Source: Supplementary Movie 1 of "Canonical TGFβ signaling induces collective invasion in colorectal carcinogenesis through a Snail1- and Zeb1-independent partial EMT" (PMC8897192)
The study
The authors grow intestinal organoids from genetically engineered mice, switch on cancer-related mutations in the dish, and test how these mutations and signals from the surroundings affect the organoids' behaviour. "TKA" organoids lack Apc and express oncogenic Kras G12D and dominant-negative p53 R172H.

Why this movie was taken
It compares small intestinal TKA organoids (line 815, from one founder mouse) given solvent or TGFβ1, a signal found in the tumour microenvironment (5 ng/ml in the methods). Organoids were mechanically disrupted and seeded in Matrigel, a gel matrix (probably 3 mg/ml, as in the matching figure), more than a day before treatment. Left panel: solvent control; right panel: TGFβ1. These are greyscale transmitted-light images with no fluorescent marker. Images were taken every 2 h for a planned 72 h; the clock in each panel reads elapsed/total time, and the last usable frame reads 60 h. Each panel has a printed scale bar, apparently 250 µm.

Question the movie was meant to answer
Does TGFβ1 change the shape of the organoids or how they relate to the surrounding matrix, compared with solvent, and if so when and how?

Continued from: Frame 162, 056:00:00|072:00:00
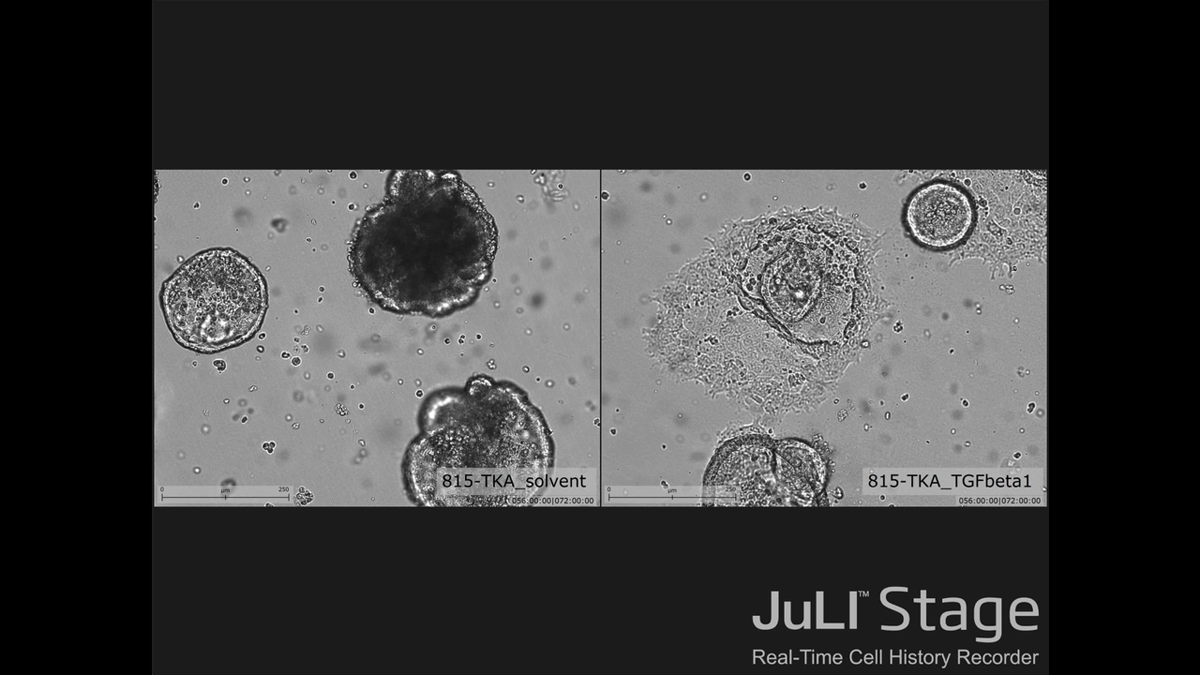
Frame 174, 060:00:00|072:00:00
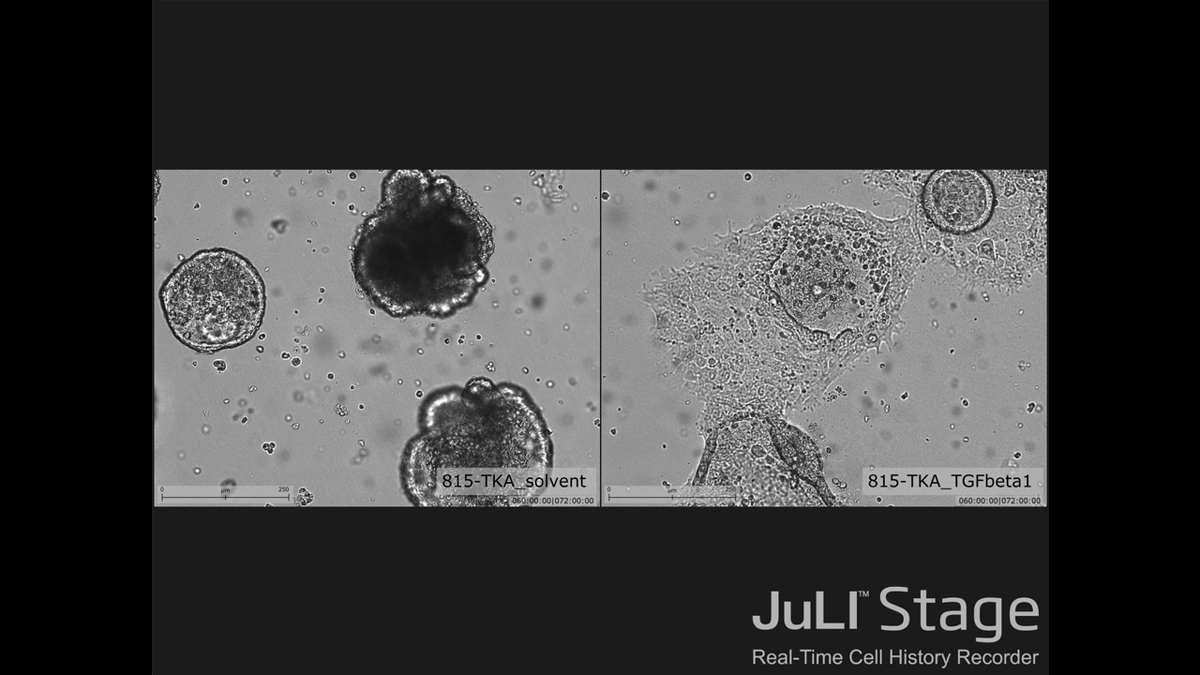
TGFβ1-treated organoids are now joining into a shared, matrix-engaging epithelial sheet. The central sheet meets the bottom pair by 58 h, and by 60 h its opposite edge appears to reach the advancing corner sheet. Contact in projection does not prove new junctions, but cells spreading and pulling across the gel fit this best. The small overlapping organoid loses its distinct outline by 58 h, leaving rounded bodies that are probably lumen debris or shed cells. The bottom pair's walls become stretched and tapered toward the sheet, as if under traction.

The upper treated cyst stays round and similar in size, yet moves about 45 µm over the corner sheet. Several granules near that sheet's front shift in the same general direction, by up to about 30 µm, while more distant ones stay put. The spreading cells are therefore probably drawing in gel and carrying the cyst with it, so its displacements need not reflect its own traction.

The largest solvent organoid narrows by about 4% and is now almost opaque, and the other two stop widening, but none spreads. Within these few organoids, TGFβ1 is thus associated with delayed, uneven, collective spreading, first hinted at by the corner organoid's fringe at 28 h and clearest from about 44 h; EMT remains untested.

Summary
TKA organoids are closed epithelial cysts whose size and roundness probably reflect cell division, fluid pumping, sealed junctions and cortical tension. For the first 18 h, both groups mostly inflated without invading the gel. From then on, the large and upper TGFβ1-treated cysts gained little width while solvent cysts kept growing, but a smaller treated cyst also kept growing, so general arrest is unlikely.

The treated corner organoid responded first: it retracted between 22 and 24 h and carried a fringe of projections from 28 h, then briefly rounded up at 40 h before losing its smooth wall again. By 40 h the still inflated large treated cyst bore short basal bumps, which became a fringe of spikes by 42 to 44 h. By 50 h its neighbour had flattened into an angular sheet, and by 54 h the corner organoid had also lost its cyst rim. By 60 h these organoids and the bottom pair appeared to join into one spiky-edged sheet, while the upper cyst stayed round. Granules in the gel were drawn 15 to 30 µm toward the spreading organoids, so the epithelium probably gripped and pulled its matrix collectively as lumen pressure and cortical tension failed.

The largest solvent cyst shrank from 38 h, becoming dark and lobed, but no solvent organoid spread.

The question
Partly answered. In these fields, TGFβ1-treated organoids changed from smooth cysts to flattened, spreading sheets that displaced the matrix, and solvent organoids did neither. The frames at 28 to 34, 44, 50 and 60 h show the sequence: first fringe, spikes, flattening, then apparent joining. The delay, from 28 h in the first organoid to about 54 h in the bottom pair, suggests a slow change of cell state rather than an immediate contractile response. Later work on organoids with these mutations links TGFβ1-induced cohesive sheets to partial EMT [PMC12092639].

The movie has one field per condition, few organoids and unequal starting densities, so it cannot establish how general the effect is. Without depth information, it cannot separate invasion through Matrigel from spreading along the dish or gel surface. Nor can it show SMAD signalling or EMT.

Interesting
Intact treated cysts shifted by tens of micrometres from the first 10 h, and between 18 and 26 h many gel granules moved with two of them, before any spikes were visible. The gel was therefore deforming early, but whether cells pulled it, or swelling or collapsing cysts displaced it, is unclear; confidence is low. Tracking beads through the gel's depth, with and without myosin inhibition, would test this.

The upper treated cyst resisted flattening even over a spread sheet at 60 h. It began at a different focal depth, so it may lack contact with a stiff surface, or its cells may respond less to TGFβ1. Resistance is clear, its cause uncertain. Z-stacks with a SMAD reporter, and organoids seeded at controlled heights, would distinguish these.

The corner organoid collapsed about 4 h before its fringe appeared, whereas the large treated cyst became fringed while inflated, so collapse may help spreading but is not required for protrusion. The largest solvent cyst shrank and darkened after 38 h without spreading, so loss of volume appears insufficient; confidence is moderate, from one cyst. Dye-leak and cell-death assays could show why it shrank, and puncturing cysts with or without TGFβ1 would test whether collapse promotes spreading.

